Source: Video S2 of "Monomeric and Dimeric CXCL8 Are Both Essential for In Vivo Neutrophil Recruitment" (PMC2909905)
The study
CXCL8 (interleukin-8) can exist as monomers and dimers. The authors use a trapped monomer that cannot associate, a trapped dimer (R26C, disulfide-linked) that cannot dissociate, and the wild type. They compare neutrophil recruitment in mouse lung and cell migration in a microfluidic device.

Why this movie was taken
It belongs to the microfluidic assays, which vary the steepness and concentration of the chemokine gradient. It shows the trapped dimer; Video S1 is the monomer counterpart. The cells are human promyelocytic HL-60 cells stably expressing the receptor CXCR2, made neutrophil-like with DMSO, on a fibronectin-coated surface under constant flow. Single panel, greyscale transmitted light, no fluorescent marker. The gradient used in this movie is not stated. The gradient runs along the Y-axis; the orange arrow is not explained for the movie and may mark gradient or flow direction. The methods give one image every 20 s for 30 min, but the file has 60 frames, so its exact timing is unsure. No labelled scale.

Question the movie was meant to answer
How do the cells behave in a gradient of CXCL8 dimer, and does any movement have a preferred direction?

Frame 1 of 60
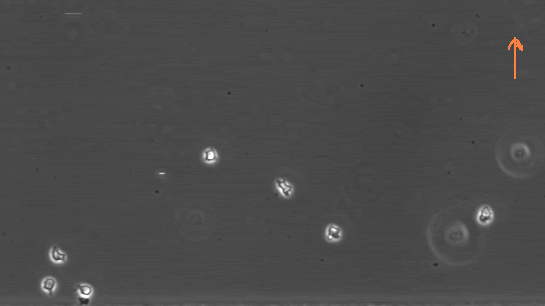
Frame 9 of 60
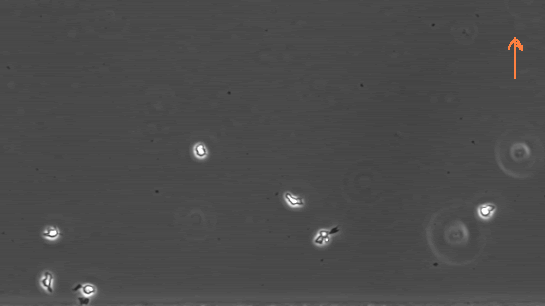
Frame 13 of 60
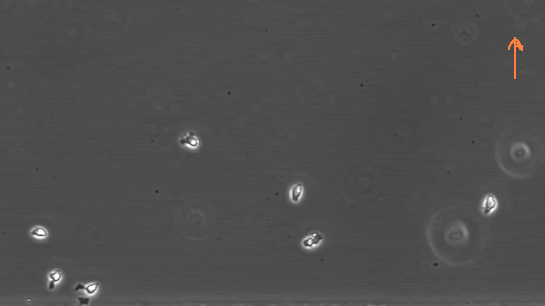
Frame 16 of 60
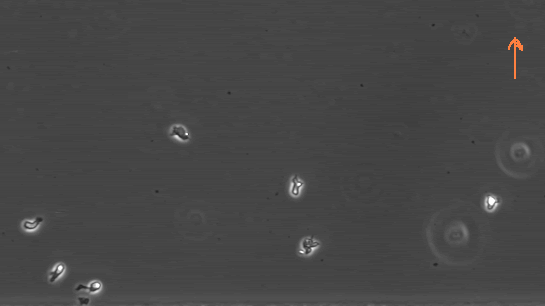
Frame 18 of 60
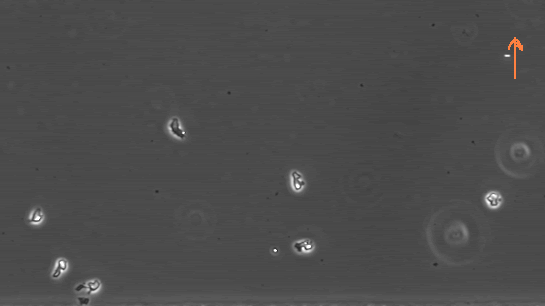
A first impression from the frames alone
Forward progress switches on at about frames 7-12 in four separate cells, then runs at a nearly constant average rate. Seen: by eye on the contact sheets, the uppermost, isolated and original edge-side cells barely move along the arrow until about frames 7-9. The middle cell moves against the arrow until about frames 9-11. All four then start gaining ground within a few frames of each other, although they sit far apart. Averaged over the five cells that stay in view, forward gain is about zero in the first eight frames. It is then roughly equal per frame for frames 9-22, 22-40 and 40-60. Fixed specks do not shift, so this is not stage drift. Exceptions: the cell that later leaves advances from frame 1, and the lower central cell only starts at about frames 19-21. Inference: the dimer gradient may reach or settle across the field at about that time, or the cells may share a response delay. The notes treat the early disorder as random motility, but it may be an internal pre-stimulus baseline, which the movie otherwise lacks.

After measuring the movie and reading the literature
Cells start slowly, then crawl faster up-gradient
In one movie, six of six neutrophil-like cells in a gradient of paired CXCL8 moved more slowly in the first eight frames than later, but a shared moment of switching on was not shown, and four of the six already leaned up the gradient at the start.

What cannot be settled comes first: there is no gradient tracer and no chemokine-free run, so the cause of any early change is untested.

The slow start itself is there. The five cells that stay in view gain nothing on average along the arrow in frames 1-8 (-0.16 px per frame), then about 1.5-1.7 in each later block. Shuffling tracks in time rarely gives this (P about 1e-4; P=0.0013 against the lowest window anywhere). With the cell that later leaves it weakens to 0.36 against 1.52 (P=0.002). Specks move less than a pixel.

A shared switch is not shown. Turns fall at frames 5, 9, 12, 13, 14 and 19, no tighter than chance (P=0.14), and only two of the four named cells lie in frames 7-12. The test found a planted shared onset in just 36% of runs, so synchrony is not disproven. The constant rate belongs to the average; three cells stall later.

Speed is the most consistent change: six of six cells are slower early. The pooled result survives dropping any cell or pair I tried (P<=0.004), yet singly only the edge cell passes 0.05. Heading is mixed. Four of six already lean up the arrow in frames 1-8; two go the other way and turn later. Pooled heading is low early (P=0.017), but that depends on those two (P=0.54 without them). Elongation rises clearly in only two of six.

The monomer movie agrees in part. Sixteen of 19 tracks are slower in frames 1-8 than over all later frames, and 16 of 19 elongate. By frames 8-21 only 12 of 19 are faster (P=0.14), and forward gain is higher in 11 of 19 (P=0.65). Its rise is later and gradual.

My reading, at about 50%, is a staggered start-up of movement in a field that probably already carries a cue: flow is on in frame 1 and four cells lean the right way. Chance in six cells (about 19%), a shared response delay (17%) and late gradient arrival (13%) remain possible. The early frames should not be used as an unstimulated baseline.

Figure 7 has no time axis, and Methods do not say when imaging began relative to the gradient. The nearest paper I opened shows neutrophil-like cells speeding up and orienting after an fMLF gradient is made, steady after about five minutes. What is left as new is a small, uncontrolled example under CXCL8 dimer.

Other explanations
1. GRADIENT ARRIVES OR SETTLES ACROSS THE FIELD AT FRAMES 7-12 (first reader). About 13%. For: pooled forward gain near zero then positive; middle reverses at about frame 9; pooled heading low early. Against: 4 of 6 cells already head up-gradient, the leaver gains 20.8 px before frame 9, lower central turns only at 19; flow on in frame 1. A different flow mixer forms its gradient within a minute. No tracer, so not excluded.

2. SHARED RESPONSE DELAY TO A GRADIENT APPLIED JUST BEFORE FRAME 1. About 17%. For: published timescale fits. Against: hinge spread no tighter than chance (P=0.14), in a test that finds a planted onset only 36% of the time.

3. CHANCE TURNING AND PAUSING IN SIX CELLS, with cells and window chosen after viewing. About 19%. For: the heading deficit vanishes without two cells (P=0.54); singly the slow start passes 0.05 in 1 of 6 cells; deep pauses recur later. Against: pooled speed stays low whichever listed cells are dropped (P<=0.004) and the window survives a search over all windows (P=0.0013).

4. DRIFT, TRACKING OR REPEATED FRAMES. About 1%. Specks move at most 0.8 px; every frame differs from the next.

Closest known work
Nearest opened: PMC4422560, Collins 2015, PLB-985 neutrophil-like cells before and after light-made fMLF gradients. Same: cells speed up and gain directional bias soon after onset, steady after about 5 min. Differs: fMLF, known onset, hundreds of cells, no flow. Left as new: only that a slow start is visible in six cells under trapped CXCL8 dimer, with gradient onset unknown.

PMC4427402 (opened): flow gradient within the first minute, stable for 2 h. Differs: other device and attractant.

PMC7158383 (opened): review of flow-based neutrophil devices; no dimer timing.

PMC9630654 (abstract opening only): motility and directional sensing as separable activities.

PMC3158102, PMC2856662 (opened): CXCR2-expressing dHL-60 cells with CXCL8; passages read give no onset timing.

Reference 18 of the source, on the device, was not found.

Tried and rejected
Drift and repeated frames: rejected. Early frames as a chemokine-free baseline: not supported, as 4 of 6 cells already head up-gradient. Synchronous change points: not significant in two tests, with low power. Flow starting during the clip: streaks already in frame 1. Forward switch in the monomer movie: 11 of 19, P=0.65. Early orientation defect common to the cells: gone when middle and lower central are dropped (P=0.54). Shared elongation in the dimer movie: clear in only 2 of 6. Monomer speed by frames 8-21: 12 of 19, P=0.14. Monomer linking is approximate where cells crowd, and a longer-track subset (11 tracks) gave a cleaner speed result than the 19. Searches for CXCR2 or dimer onset timing found nothing.

